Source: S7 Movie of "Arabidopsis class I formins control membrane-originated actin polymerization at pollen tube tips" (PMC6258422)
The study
The authors use T-DNA insertion mutants and live imaging in Arabidopsis thaliana to test what two class I formins (actin-nucleating proteins), AtFH3 and AtFH5, do in the actin cytoskeleton and growth of pollen tubes.

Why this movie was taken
It is the wild-type reference, to be compared with matching movies of fh3-1, fh5-2 and fh3-1 fh5-2 mutant tubes. It shows one living, growing pollen tube germinated in vitro, with no drug treatment. The tube expresses Lifeact-eGFP from the pollen promoter Lat52; Lifeact binds actin filaments, so brighter signal (white on black) means more filamentous actin. Single grey-scale panel, with the tube upright and its tip towards the top. Time-lapse Z-series were taken with 0.7 µm steps, one time point every 2 s; how the sections were combined for the movie is not stated. 180 frames, with a printed clock running from 0 to 358 s. No scale bar is visible in the frames.

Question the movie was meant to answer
How are actin filaments arranged in the tip region and the shank of a wild-type pollen tube, where do filaments appear, and how do they change over time?

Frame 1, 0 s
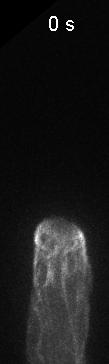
A pollen tube is one cell that elongates only at its tip, where secretory vesicles fuse to add membrane and wall material while turgor stretches the soft apical wall. Actin organises that supply: in the shank, long bundles serve as tracks along which myosins carry organelles and vesicles, and in the apex and subapex, finer, rapidly turning-over filaments are thought to guide vesicles to the growing surface. Formins nucleate actin and elongate filaments from their barbed ends. Class I formins such as AtFH3 and AtFH5 carry a transmembrane segment, so they can start filaments from membranes, and this wild-type tube sets the standard against which their loss will be judged.

At the start the tube already has a polarised actin array. Lifeact-eGFP is strongest along the cortex at both shoulders of the dome, while the extreme apex is dimmer, so filaments are densest just behind the pole. Between the shoulders, filaments form an oblique meshwork around darker gaps, which are probably organelle-filled or filament-poor cytoplasm. Behind it they run into mostly lengthwise strands, several close to the cell edge, over a diffuse haze that may include unbound probe. One frame cannot show growth, or where these filaments began.

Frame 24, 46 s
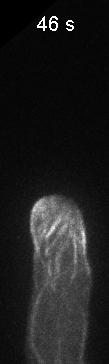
The tube is growing, and its actin array keeps rebuilding itself to stay with the tip. The apex advances by roughly two-fifths of a tube width in 46 s, yet the dense filament zone remains in the dome and just behind it. Filaments must therefore be added or carried forward at the front while the older region is depleted; the shank keeps only sparse, mostly lengthwise strands.

Within the dome, individual structures last only seconds. Lifeact-eGFP brightens at one shoulder by 16 s, and by 24 s an oblique bundle runs from that flank towards the pole. It has lost its clear outline by 30 s. A short, thick bundle stands inside the dome at 38 s, with a thinner one at 46 s, though whether these are the same is unclear. The cortical link fits membrane-based nucleation, probably by formins, followed by bundling and severing, but sliding or rearrangement of existing filaments could look similar. The opposite flank stays rich in actin throughout.

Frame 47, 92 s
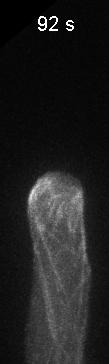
The tube keeps growing, roughly another two-fifths of its width in 46 s, while its actin shifts between short-lived apical bundles and longer shank cables. At 54–56 s a bright bundle reaches from one shoulder about halfway across the dome below the pole; by 62 s a finer oblique meshwork has replaced it, and the thick internal bundle has also lost its outline. Growth does not stop as they disappear, but it slows to about two-thirds of its 40–60 s pace between 60 and 80 s before recovering. The renewed population can therefore keep the tip supplied, though a brief shortfall is possible.

The same shoulder regains strong Lifeact-eGFP signal from 68 s, consistent with repeated filament assembly at the apical membrane, although bundling would also brighten it. Behind it, a cortical bundle stands out at 68–76 s, and by 92 s long strands run obliquely from that flank into the shank. Apical filaments may be feeding these cables, but lateral movement of existing bundles could explain them too.

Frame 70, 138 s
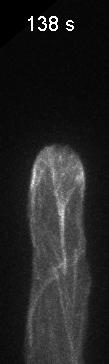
The tube gathers its fine subapical filaments into one thick central bundle while it grows on, advancing about half a tube width, slightly more than before. A short bundle brightens in the subapex by 100–102 s, and its front opens into a V by 106–116 s; a dense band crosses the dome behind the pole at 108 s, and other lengthwise strands appear beside the V. Between 122 and 138 s the V becomes a Y whose bright stem lengthens, and a neighbouring parallel strand merges into it by 128 s. The fork stays about one tube width behind the apex, so filaments probably keep zippering together as the tip advances, perhaps through crosslinkers such as villin or fimbrin.

At 138 s the arms of the Y reach one shoulder and nearly the pole, and the stem meets an oblique shank cable. This strengthens the idea that apical filaments feed the cables, though sliding could contribute. The older oblique cables had shifted rearward and hooked at their rear ends by 96–100 s, so shank cables also move. The cytoplasm beside the stem is now filament-poor, which fits gathering but also local disassembly. Both shoulders stay bright, consistent with continued assembly at the apical membrane.

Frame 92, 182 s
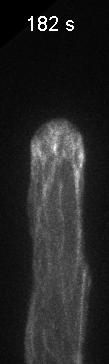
The tube takes apart or displaces its central bundle and forms a new set of subapical strands, while the tip advances a little under half a tube width without a visible pause. The Y's fork now stays nearly in place and falls behind the tip, so zippering no longer keeps pace. By 160 s its front part bends across the dome and its stem has thinned, and by 164 s the bent arm has broken from the stem. At 166–168 s the subapical core is almost empty, yet at 170 s a strand returns along the stem's old line for much of its length. Loss and return within a few seconds suggest that part of the bundle left the imaged depth and came back, although severing and depolymerisation, perhaps by ADF/cofilin, fit the broken arm.

Meanwhile Lifeact-eGFP concentrates in patches inside the dome and at one shoulder, whose flank gains a thick cortical bundle that persists. From 174 s, more thin strands lie behind this actin-rich zone, and by 182 s several run lengthwise or obliquely into the shank. Some may arise at the front from membrane formins, but remnants of the old bundle could also supply them. The oblique shank cable has gone as well, so shank cables also reorganise.

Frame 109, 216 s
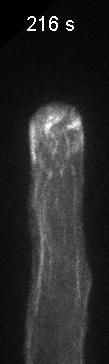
The tube now brings its brightest actin up to the pole itself, then breaks the array up again. A lengthwise bundle lies inside the dome at the start; by 186–188 s its front is within about a tenth of a tube width of the apical edge, by 194–196 s it reaches it, and by 204 s a short, thick oblique bundle abuts the pole, which was dimmer than the shoulders at the start. Because the bundle is present inside the dome before it touches the edge, an existing bundle lengthening or swinging into place explains this at least as well as growth from the apical membrane by formins, which may still add to the later brightening. It has spread out by 210 s, and by 216 s two thick oblique bundles lie in the dome, one near a shoulder.

Between 194 and 204 s a bundle curves inward from one flank, and finer strands link the dome to the shank. By 216 s most strands fade about one tube width behind the tip, consistent with severing there. The opposite flank's thick bundle has also faded, while a lengthwise shank cable stands out more clearly. The tip advances only about three-tenths of a tube width in 34 s, slowing to about 70% of its previous pace after 200 s.

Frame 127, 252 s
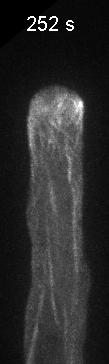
The tube turns its dome bundles back into a fine meshwork and rearranges the shank cables, while the tip advances about three-tenths of a tube width in 36 s. By 222 s the oblique apical bundle has lengthened across the dome, and at 226–230 s its outer end merges with one shoulder, which brightens at the same time and stays strong. That shoulder therefore gains at least some actin by rearrangement, though renewed assembly at the membrane could add to it. The bundle then fragments: a V of strands behind it at 240 s shrinks to a bright spot by 244–246 s, becomes a short oblique bundle at 248 s and is gone by 252 s, which fits severing and disassembly.

At 222–228 s, strands link the other flank to a long cortical cable. The cable's rear end bends into a hook by 226–230 s, then straightens as the cable shifts inward and its rear end moves backward by about three-quarters of a tube width. Myosin-driven sliding or central rearward streaming probably moves it, though elongation could contribute. This strengthens the case that movement, as well as apical assembly, supplies shank cables. Along the bright shoulder's flank, another cable becomes nearly continuous by 240–246 s.

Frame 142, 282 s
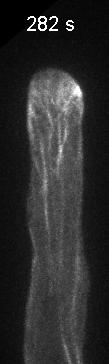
The tube concentrates actin at one apical shoulder and sends bundles rearward from it, while the tip advances about a third of a tube width in 30 s. At 256 s the dome still holds scattered patches; by 262 s an oblique bundle links that shoulder to the subapex. At 268–276 s several bundles converge on a bright focus against the apical membrane, the clearest sign so far that shoulder actin feeds longer strands. Membrane formins probably nucleate there, although bundling or bundle capture could also form the focus. By 282 s the link has faded, but the focus and rear strands remain, consistent with severing near the front.

From the opposite flank, a cortical bundle curves inward and by 272 s joins a strand from the dome in a Y. Its stem lengthens rearward through 282 s, so zippering, perhaps with sliding, recurs. Older shank cables shift sideways and rearward or fade, consistent with transport plus disassembly.

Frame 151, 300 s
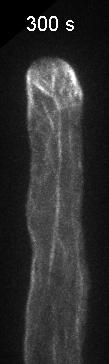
The tube spreads its shoulder actin along the apical membrane and joins short bundles into one long cable, while the tip advances about a fifth of a tube width in 18 s, slightly faster than its usual pace. The focus at the shoulder elongates toward the pole from 284 s, and by 294–296 s it forms a nearly continuous cortical band. This fits assembly along fresh membrane, probably by formins, though filaments spreading out of the focus could contribute. From about 284 s the dome also begins to veer away from this shoulder.

The cable from the opposite flank loses its front link, and both ends move rearward, together by most of a tube width by 296 s. That favours sliding, probably myosin-driven or carried by streaming, over zippering alone for its earlier lengthening. A separate bundle from the dome overlaps its front end, and by 300 s the two look continuous, consistent with crosslinking.

Within the dome, short pieces at 292 s align into a bent bundle that reaches the opposite shoulder by 300 s and meets a pole-directed strand and the long cable. Apical actin and shank cable are now connected, by capture or new growth.

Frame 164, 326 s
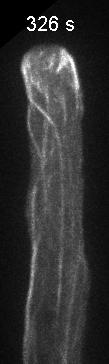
The tube anchors a bundle at its growing surface, while the tip advances about a fifth of a tube width in 26 s, its usual pace, and keeps veering away from the shoulder's cortical band. The pole-directed strand inside the dome reaches the apical edge by 302–306 s, then shortens from its inner end, so that by 310–312 s a compact focus is left just beside the pole. From 316–318 s the focus lengthens inward again, and by 322–324 s it is a spike nearly half a tube width long, rooted at the membrane. The regrowth fits nucleation by membrane formins, with bundling, but the focus may itself be the remnant of a strand that arrived from inside, so it does not prove where filaments start. By 326 s the spike splays toward the cortical band.

The bent dome bundle fades by 308–312 s, probably by severing, but a second bundle curving in from the same flank joins the long cable and thickens by 318 s. Behind this junction the cable thins, and its brighter rear part shifts slightly backward, consistent with disassembly plus sliding. Farther back, a cortical cable along that same flank brightens steadily, so one shank cable is reinforced as another declines.

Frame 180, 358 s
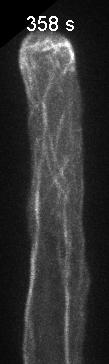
The tube fans its shoulder actin across the dome and rebuilds a long shank cable, while the tip advances about a fifth to a quarter of a tube width in 32 s, near its usual pace, and finishes displaced sideways, away from that shoulder. The membrane-rooted spike thickens by 332 s, and at 336 s several bundles radiate inward from the shoulder. They curve around a filament-poor gap at 342–348 s, then give way to a band just below the pole, linking both shoulders by 358 s. Continued formin nucleation with bundling fits this, though swinging bundles could contribute. Actin along that shoulder's flank peels inward and breaks up behind the dome, consistent with severing.

The old central cable fades by 332–342 s. Crossing bundles from the opposite flank shift rearward, converge and by 352 s join a rear strand as one long cable, probably by sliding and crosslinking. Its front is fragmenting by 358 s, while the cortical cable along that opposite flank stays the brightest cable of the shank. Steady growth thus continues with a polarised actin pattern whose individual filaments and bundles are repeatedly replaced.

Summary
The tube extends only at its tip, while its actin array is rebuilt to stay with the advancing dome. The tip advances a little over three tube widths in 358 s, about 0.55 widths per minute, slowing to roughly 0.4 at 60–80 and 200–220 s but never stopping visibly. Lifeact-eGFP stays strongest in the dome, usually at one or both shoulders, while the shank holds fewer, longer and mostly lengthwise cables.

Within this steady pattern, individual structures last seconds to tens of seconds. A subapical bundle grows from 100 s into a Y by 122–138 s; it breaks at 164 s and is almost out of view at 166–168 s, before a strand returns along its line. Thick bundles form in the dome at 204–216 s. Later bundles converge on a shoulder focus (268–276 s), and a strand that reaches the pole from inside shortens to a focus and regrows as a membrane-rooted spike (302–324 s). Shank cables form by joining and rearward movement (284–300 s), then fade or are replaced, and by 358 s a band links both shoulders. Apical nucleation, probably by formins, with bundling, severing and transport would explain this cycle.

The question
This movie answers the question partly. The arrangement is clear: dense, changing meshwork and bundles fill the dome and subapex, and sparser lengthwise cables occupy the shank (0, 138, 216, 300 and 358 s). Their change over time is also clear, with bundles gathering, branching, sliding and fading within seconds (122–168 and 284–300 s).

Where filaments appear is less certain. The shoulder focus at 268–276 s and the inward regrowth of the spike at 316–324 s fit origin at the apical membrane, which other live imaging supports (PMC7744591). However, the bundles that abut the pole at 194–204 s and 302–306 s lay inside the dome first, Lifeact reports no filament polarity, and bundling or depth changes also alter brightness. One wild-type tube cannot show which formin acts. In the matching movies the dome is about 1.5 times as bright as the shank here, 1.2 in fh5-2, 1.0 in fh3-1 and only 0.6 in the double mutant; with one tube each, this fits both formins supplying apical actin.

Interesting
1. The dome veers sideways from about 284 s, away from the shoulder that was richest in actin earlier (226–260 s); the excess has largely evened out as the turn proceeds. Over the whole movie, actin asymmetry precedes sideways movement away from the richer side by roughly 30–60 s (correlation about −0.7). Confidence is low: there are only two or three swings in one tube, and the single-mutant tubes show no such clear lag. Local actin might bias vesicle delivery, since exocytosis steers pollen tubes (PMC5698331), or both may follow an earlier cue. Image Lifeact with exocytosis and ROP-activity markers in tubes induced to turn, and test which changes first.

2. Growth continues at about 0.58 widths per minute as the central bundle breaks and briefly leaves view (164–168 s), yet slows by about a quarter at 60–80 and 200–220 s, when no single central bundle is lost. Tip supply therefore does not seem to depend on that bundle. I am fairly sure of the speeds, but not of any cause, and the bundle may only have left the imaged depth. Correlate tip speed with actin and vesicle signals across many tubes, with brief low-dose latrunculin.

3. A shank cable moves rearward by most of a tube width, both ends together (284–296 s), suggesting myosin-driven sliding or streaming. Confidence is moderate, since the cable could be confused with neighbours. Photobleach marks on cables, and compare myosin XI mutants.

